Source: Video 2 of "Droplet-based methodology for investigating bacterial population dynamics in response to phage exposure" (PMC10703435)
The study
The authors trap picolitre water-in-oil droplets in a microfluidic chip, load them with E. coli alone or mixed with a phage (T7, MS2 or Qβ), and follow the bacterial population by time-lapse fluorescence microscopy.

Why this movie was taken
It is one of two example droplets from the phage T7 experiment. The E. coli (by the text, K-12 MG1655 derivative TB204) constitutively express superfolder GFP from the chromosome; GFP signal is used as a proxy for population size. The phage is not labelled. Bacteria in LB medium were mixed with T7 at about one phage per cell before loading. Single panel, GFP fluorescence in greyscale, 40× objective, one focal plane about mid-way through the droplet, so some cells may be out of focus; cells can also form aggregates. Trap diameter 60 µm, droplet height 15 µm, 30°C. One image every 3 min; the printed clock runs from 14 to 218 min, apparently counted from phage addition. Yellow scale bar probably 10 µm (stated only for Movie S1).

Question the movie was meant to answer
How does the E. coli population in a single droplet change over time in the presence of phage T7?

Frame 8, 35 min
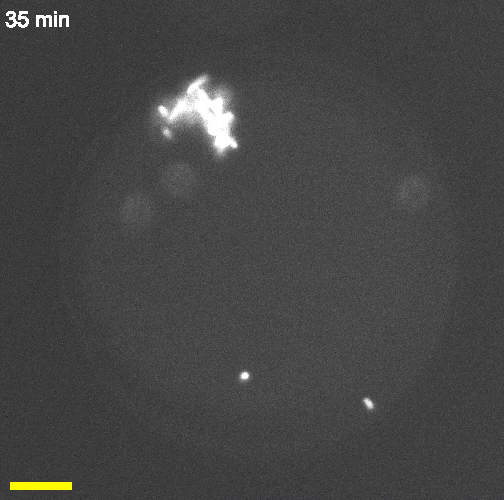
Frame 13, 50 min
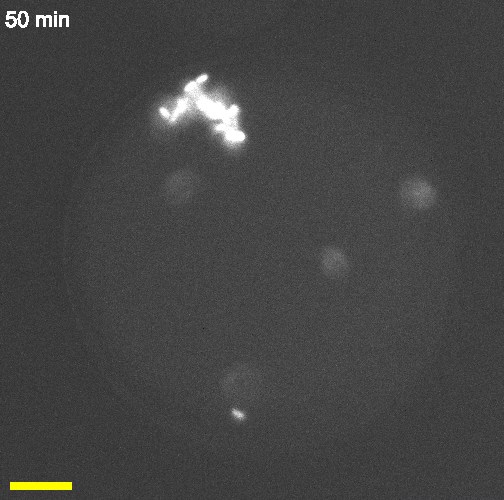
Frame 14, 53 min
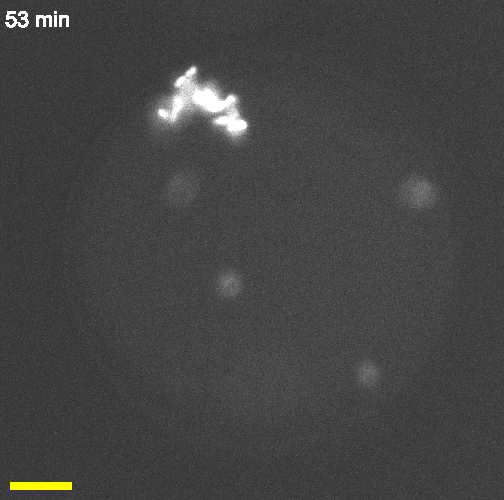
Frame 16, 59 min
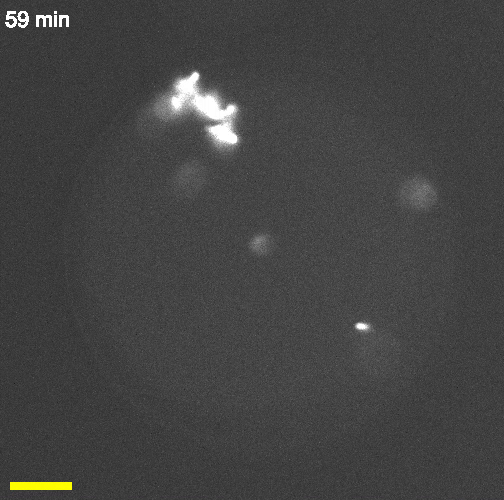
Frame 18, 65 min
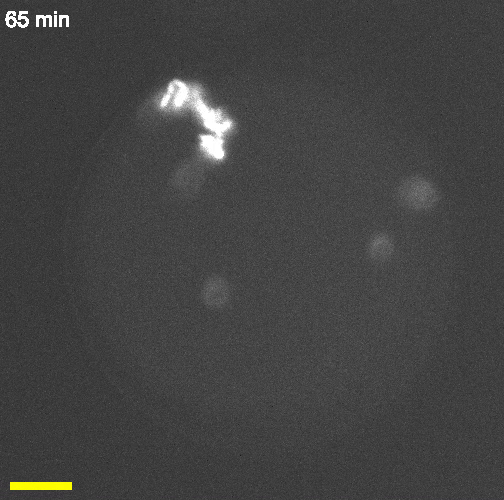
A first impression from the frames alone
Lysis comes late but is nearly synchronous, about an hour after a typical first T7 burst was due. Frames show a largely intact population through 83 min, then loss of nearly all cells between about 86 and 107 min. From other work, a T7 latent period at 30°C is probably about half an hour, and mixing at about one phage per cell should leave only a minority uninfected at first. A few early bursts (one free cell missing at 65 min, slow decline of clump GFP from 44 min) that seed a common second round would explain both the delay and the synchrony. A long first cycle in slow-growing hosts, or fewer effective phages than intended in this drop, could do the same. According to the notes, the second T7 drop collapses at nearly the same time, which argues against a chance shortage of phage in one drop.

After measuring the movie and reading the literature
T7 kills droplet bacteria slowly, then suddenly
In 2 of 2 filmed droplets, bacteria mixed with phage T7 lose about a fifth to a quarter of their fluorescence up to 83 minutes and nearly all the rest in the next half hour, a shape already plotted in the paper whose cause, a second wave of infection or one slow first wave, these movies cannot decide.

The late collapse is real in both T7 drops, but the paper already plots it, and the two-round explanation is not established.

What is seen. In Movie S2 the total GFP peaks at about 41 min, slides to 75% of peak by 83 min, then falls to 8% by 107 min; loss accelerates about 14-fold. The first reader's 'largely intact through 83 min' misses a quarter of the signal. Movie S3 behaves alike, 78% at 83 min and 17% at 107 min, and changing the readout does not remove the late fall in either. Signal rises without phage and with MS2. At single sites, 7 of 7 stationary isolated spots lose their last signal between 89 and 104 min, while neighbours remain visible, so this is lysis and not focus. I chose those spots because they lasted, so they do not measure early lysis.

What speaks against the reader's account. A simple model with one phage per cell and a half-hour cycle empties both drops before 83 min. Very scarce phage would delay the fall, but all 17 plotted drops of about 18 cells decline, which scarcity forbids. Separate first and second waves are favoured by the fits in S2 but clearly in only 1 of 5 readouts in S3, where a single skewed wave otherwise does about as well. Two lone S3 cells keep almost constant brightness for about an hour and then burst; growing cells waiting to be infected should have brightened. Cells in the MS2 drop are also nearly flat, so this does not prove early T7 infection either.

What remains. A minority first round plus a second round fits both drops only if each cycle takes about 55 min. One slow first round in barely growing hosts, or slow phage capture, is nearly as credible. Infection times are untested: the phage is unlabelled and the clumps are saturated.

In print. Fig. 2C and Fig. 4 show the late fall; the text reports onset at 43 min and 99.4% killing, not the steep late phase. Plate cultures of the same strain collapse sooner. Slow clearance by T7 at one phage per cell, and faster clearance at higher dose, are known in bulk (PMC10235888).

The deciding experiment is a one-step growth curve in unshaken conditions, or a T7-promoter reporter across phage doses. Interest is low: a reanalysis of a published curve in two drops.

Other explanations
1) One slow first round in hosts that hardly grow, about 0.35. For: flat GFP in 2 of 2 lone S3 cells for an hour before abrupt lysis, as expected after early infection with host shut-off; S3 fits one skewed wave; drops are unshaken with limited oxygen. Against: a one-round model needs a latent period of 92-98 min and fits worse (rmse 0.055, 0.093), although that model forbids any growth after infection and a skewed latency, so it was handicapped; plates of the same strain decline at 46 min.
2) Slow phage capture at MOI 1 with a 25-40 min cycle, about 0.20. For: fits nearly as well (0.043, 0.035). Against: needs adsorption near 1e-11 mL/min, about 100-fold below my assumed value, and isolated cells outside clumps are just as late.
3) Artefact, about 0.05. Against: single-site steps, steady noise, repeat in S3, absent without T7. Clipping can flatten the early decline but cannot create the collapse.

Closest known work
Nearest: PMC10703435 (source, opened), Fig. 2C shows the same curves; left as new is only the measured acceleration and the single-site lysis times in 2 drops. PMC10235888 (opened, passages): bulk T7 at 37C, best release at 60 min for MOI 10-50, 90 min at MOI 1, 150 min at MOI 0.1; same slow clearance at MOI 1 and dose dependence, no drops or single cells. PMC11323501 (opened, passages): theory of multi-cycle curves and variable latent period, no T7 drops. PMC11863960 (opened, passages): T7 eclipse about 10 to 17 min when cooled to 30C. PMC8365609 (opened, passages): T7 lysis at 15.2 min in BL21 at 37C. PMC13483400 (abstract only): starved hosts can prolong latent periods. PMC134924 could not be opened, a lead only.

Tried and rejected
MOI 1 with a 25-40 min cycle and fast adsorption (fails in 2 of 2 drops). MOI 0.2 with that cycle (fails). MOI near 0.002 (fits the curve but contradicted by 17 of 17 drops declining). Focus, splice and bleaching artefacts. My first two-component test in S3 was not robust to readout or to a skewed single wave, so I dropped the claim that both drops show two waves. Flat GFP as proof of T7 shut-off was dropped because S4 cells are also nearly flat. Free swimming cells cannot be tracked at 3-min intervals.

